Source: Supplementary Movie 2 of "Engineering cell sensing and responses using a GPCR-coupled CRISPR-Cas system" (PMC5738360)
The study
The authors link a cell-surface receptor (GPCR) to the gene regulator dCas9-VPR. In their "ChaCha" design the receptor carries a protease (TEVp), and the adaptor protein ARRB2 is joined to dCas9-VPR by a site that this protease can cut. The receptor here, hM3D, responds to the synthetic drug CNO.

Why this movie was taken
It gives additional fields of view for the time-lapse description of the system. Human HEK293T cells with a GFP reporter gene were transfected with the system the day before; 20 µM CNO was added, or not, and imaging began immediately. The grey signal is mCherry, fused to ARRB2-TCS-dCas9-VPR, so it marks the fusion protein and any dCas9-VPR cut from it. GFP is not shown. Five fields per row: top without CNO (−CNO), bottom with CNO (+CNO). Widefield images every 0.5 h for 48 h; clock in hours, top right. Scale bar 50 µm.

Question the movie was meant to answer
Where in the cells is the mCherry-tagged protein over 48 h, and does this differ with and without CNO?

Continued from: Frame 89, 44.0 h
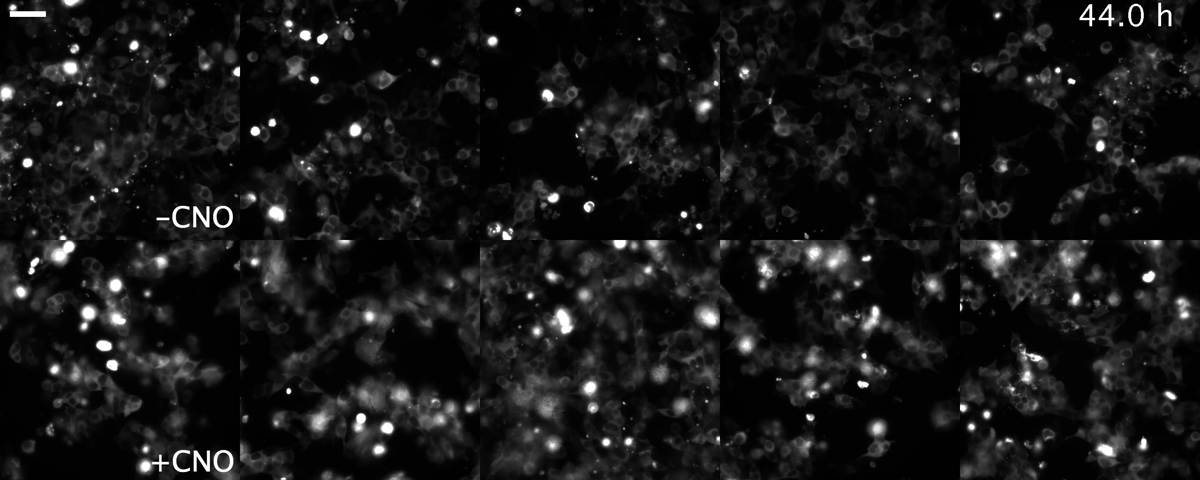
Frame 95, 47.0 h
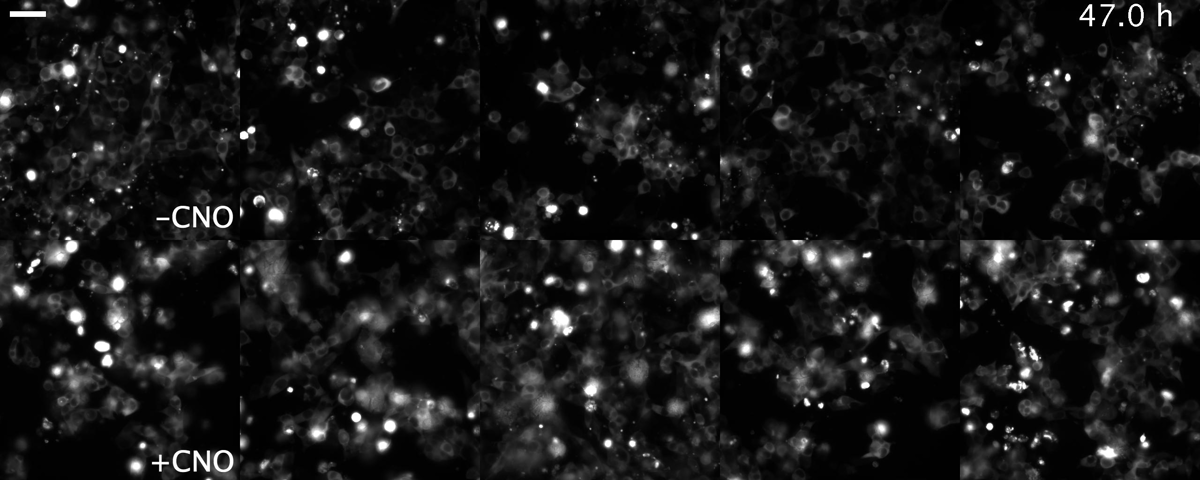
At 47 h the relay still shows no drug-dependent shift of mCherry-tagged protein into nuclei. In the first field of each row, ring-shaped cells, including the close +CNO pair, keep dark nuclei through all three hours. With expression no longer rising obviously, uptake of freed dCas9-VPR has not overtaken the cytoplasmic pool, most of which is probably still uncut fusion.

Breakdown of strongly expressing cells goes on. In the fifth +CNO field, the jagged mass separates into many bright pieces, and a second group of fragments lies just below it by 47 h, consistent with the death suspected earlier, though no marker confirms it.

Without CNO, a pointed cell in the second field retracts into a brighter oval that still has a darker centre, while another near that field's edge becomes a rounded body with a bright crescent. Rounding therefore concentrates the signal, at least at first, without filling the nucleus. Debris in the first −CNO field persists, so any clearance is slow.

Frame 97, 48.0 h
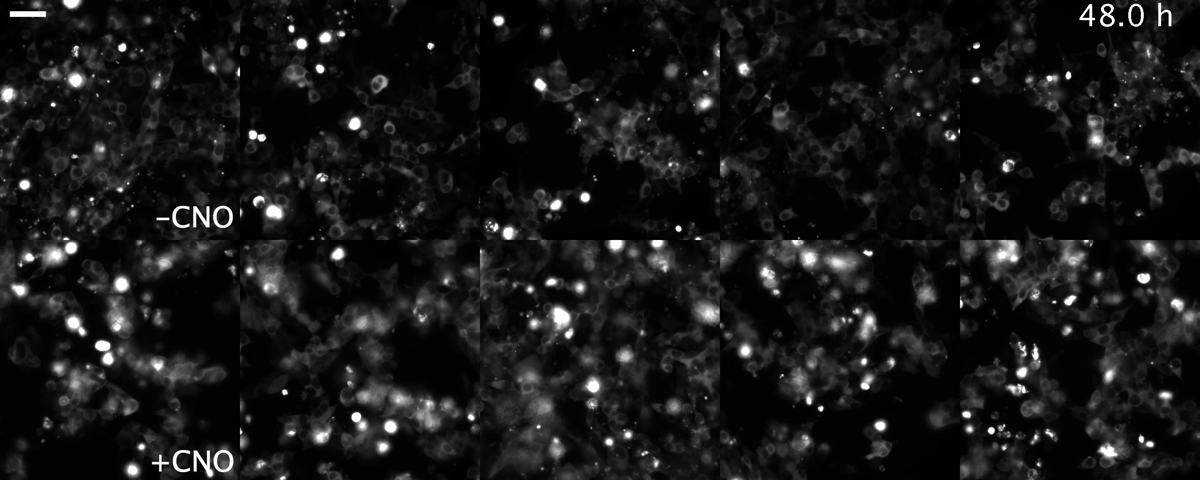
At 48 h the mCherry-tagged protein is still mainly cytoplasmic with and without CNO. In the first field of each row, sharply focused cells, including adjacent +CNO cells, keep dark, round nuclei through the last hour. Two days of drug have therefore produced no obvious shift of the whole pool, probably because uncut fusion outweighs any freed dCas9-VPR. The relay has not failed: in the GFP recording of these fields, reporter now covers about a quarter of the +CNO area and about 3% of the −CNO area. Gene activation evidently needs only a nuclear share too small to see here. The +CNO row is still brighter, but away from the bright bodies its lead has fallen from roughly twofold to about 1.4-fold, and crowding and overlap probably supply part of that.

The −CNO cell that had rounded into a bright oval in the second field now shows a clearer ring around a dark centre, so rounding does not always lead straight to a filled, condensed body. Fragments in the fifth +CNO field persist with minor rearrangement, as do particles in the first −CNO field, so clearance of probable death debris remains slow.

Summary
In these HEK293T cells, CNO-activated hM3D should recruit ARRB2, letting the receptor's TEV protease cut dCas9-VPR free to enter the nucleus and activate GFP. mCherry reports only where intact fusion plus cut product lie.

At 0 h most resolved cells in both rows held weak cytoplasmic signal around darker nuclei. +CNO cells then brightened faster, clearly by 3.5 to 5.5 h, and led about twofold at 10 to 20 h. Their gain then slowed while −CNO cells kept rising, so the lead away from the bright bodies shrank to about 1.4-fold by 48 h. Earlier or stronger expression is the likely cause, with crowding and overlap contributing.

From about 10 h, scattered strongly expressing cells became compact and intensely bright, more often with CNO but also without it. Bright particles lay beside −CNO cells by about 7.5 h and multiplied; clear breakup followed from about 27 h with CNO, with fresh sprays around 35 to 36 h without it and striking fragments by 47 h in the fifth +CNO field. Stress or death is probable, though no marker confirms it. Sharp, intact cells kept dark nuclei to 48 h, so uncut fusion probably dominated the visible pool.

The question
In cells sharp enough to read, the mCherry-tagged protein is mainly cytoplasmic from 0 to 48 h, with no obvious nuclear shift on CNO. The 0 and 7.5 h frames show this in both rows; at 30.5 h the third +CNO field and at 48 h the first field of each row show it late. The movie answers partly. It argues against bulk relocation, but widefield haze, saturation and piled-up +CNO cells hide many nuclei, and one tag cannot separate cut from intact protein. The authors' separate GFP recording (Supplementary Movie 3), which shows these same fields, shows that the relay works: reporter appears from about 10.5 h with CNO and from about 20 h, weakly, without. By 48 h it covers about 25% of the +CNO area and 3% of the −CNO area. A small, active nuclear pool therefore probably suffices. CNO cells differ in brightness and condensation, not clearly in location.

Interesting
First, +CNO cells gain more signal within hours, before any GFP is general. hM3D's Gq signalling might boost the plasmid promoter or stabilise the fusion. Confidence in a drug effect is moderate, because the rows overlapped at 0 h yet all five +CNO fields led all five −CNO fields by 5.5 h; confidence in the mechanism is low. Test: CNO on cells lacking hM3D, a Gq inhibitor, and a co-transfected reference fluorophore.

Second, strongly expressing cells condense and fragment in both rows, more often with CNO. Overexpression or transfection stress may kill them, with receptor signalling adding to it. In the companion recordings many such bodies are rounded in phase contrast, and with CNO fewer carry GFP than do merely bright cells, which fits cells dying before or without reporter output. I am fairly confident of the condensation, less so of death or a drug effect. Test: caspase and membrane-integrity dyes, tracking each cell's earlier brightness across plasmid doses.

Third, late +CNO cells form hazier mounds separated by dark gaps, while −CNO cells more often stay flat and sharp. Phase contrast of one +CNO field shows a spread sheet opening gaps, with cover falling from about 82% to 74% by 20 h, while a sparser −CNO field ended no lower than it began. Gq can raise Rho-driven contractility in other cells, so they may be pulling together, though the loss begins only after several hours. Confidence is low; density or focus could explain it. Test: confocal stacks with a membrane dye, matched density and a ROCK inhibitor.

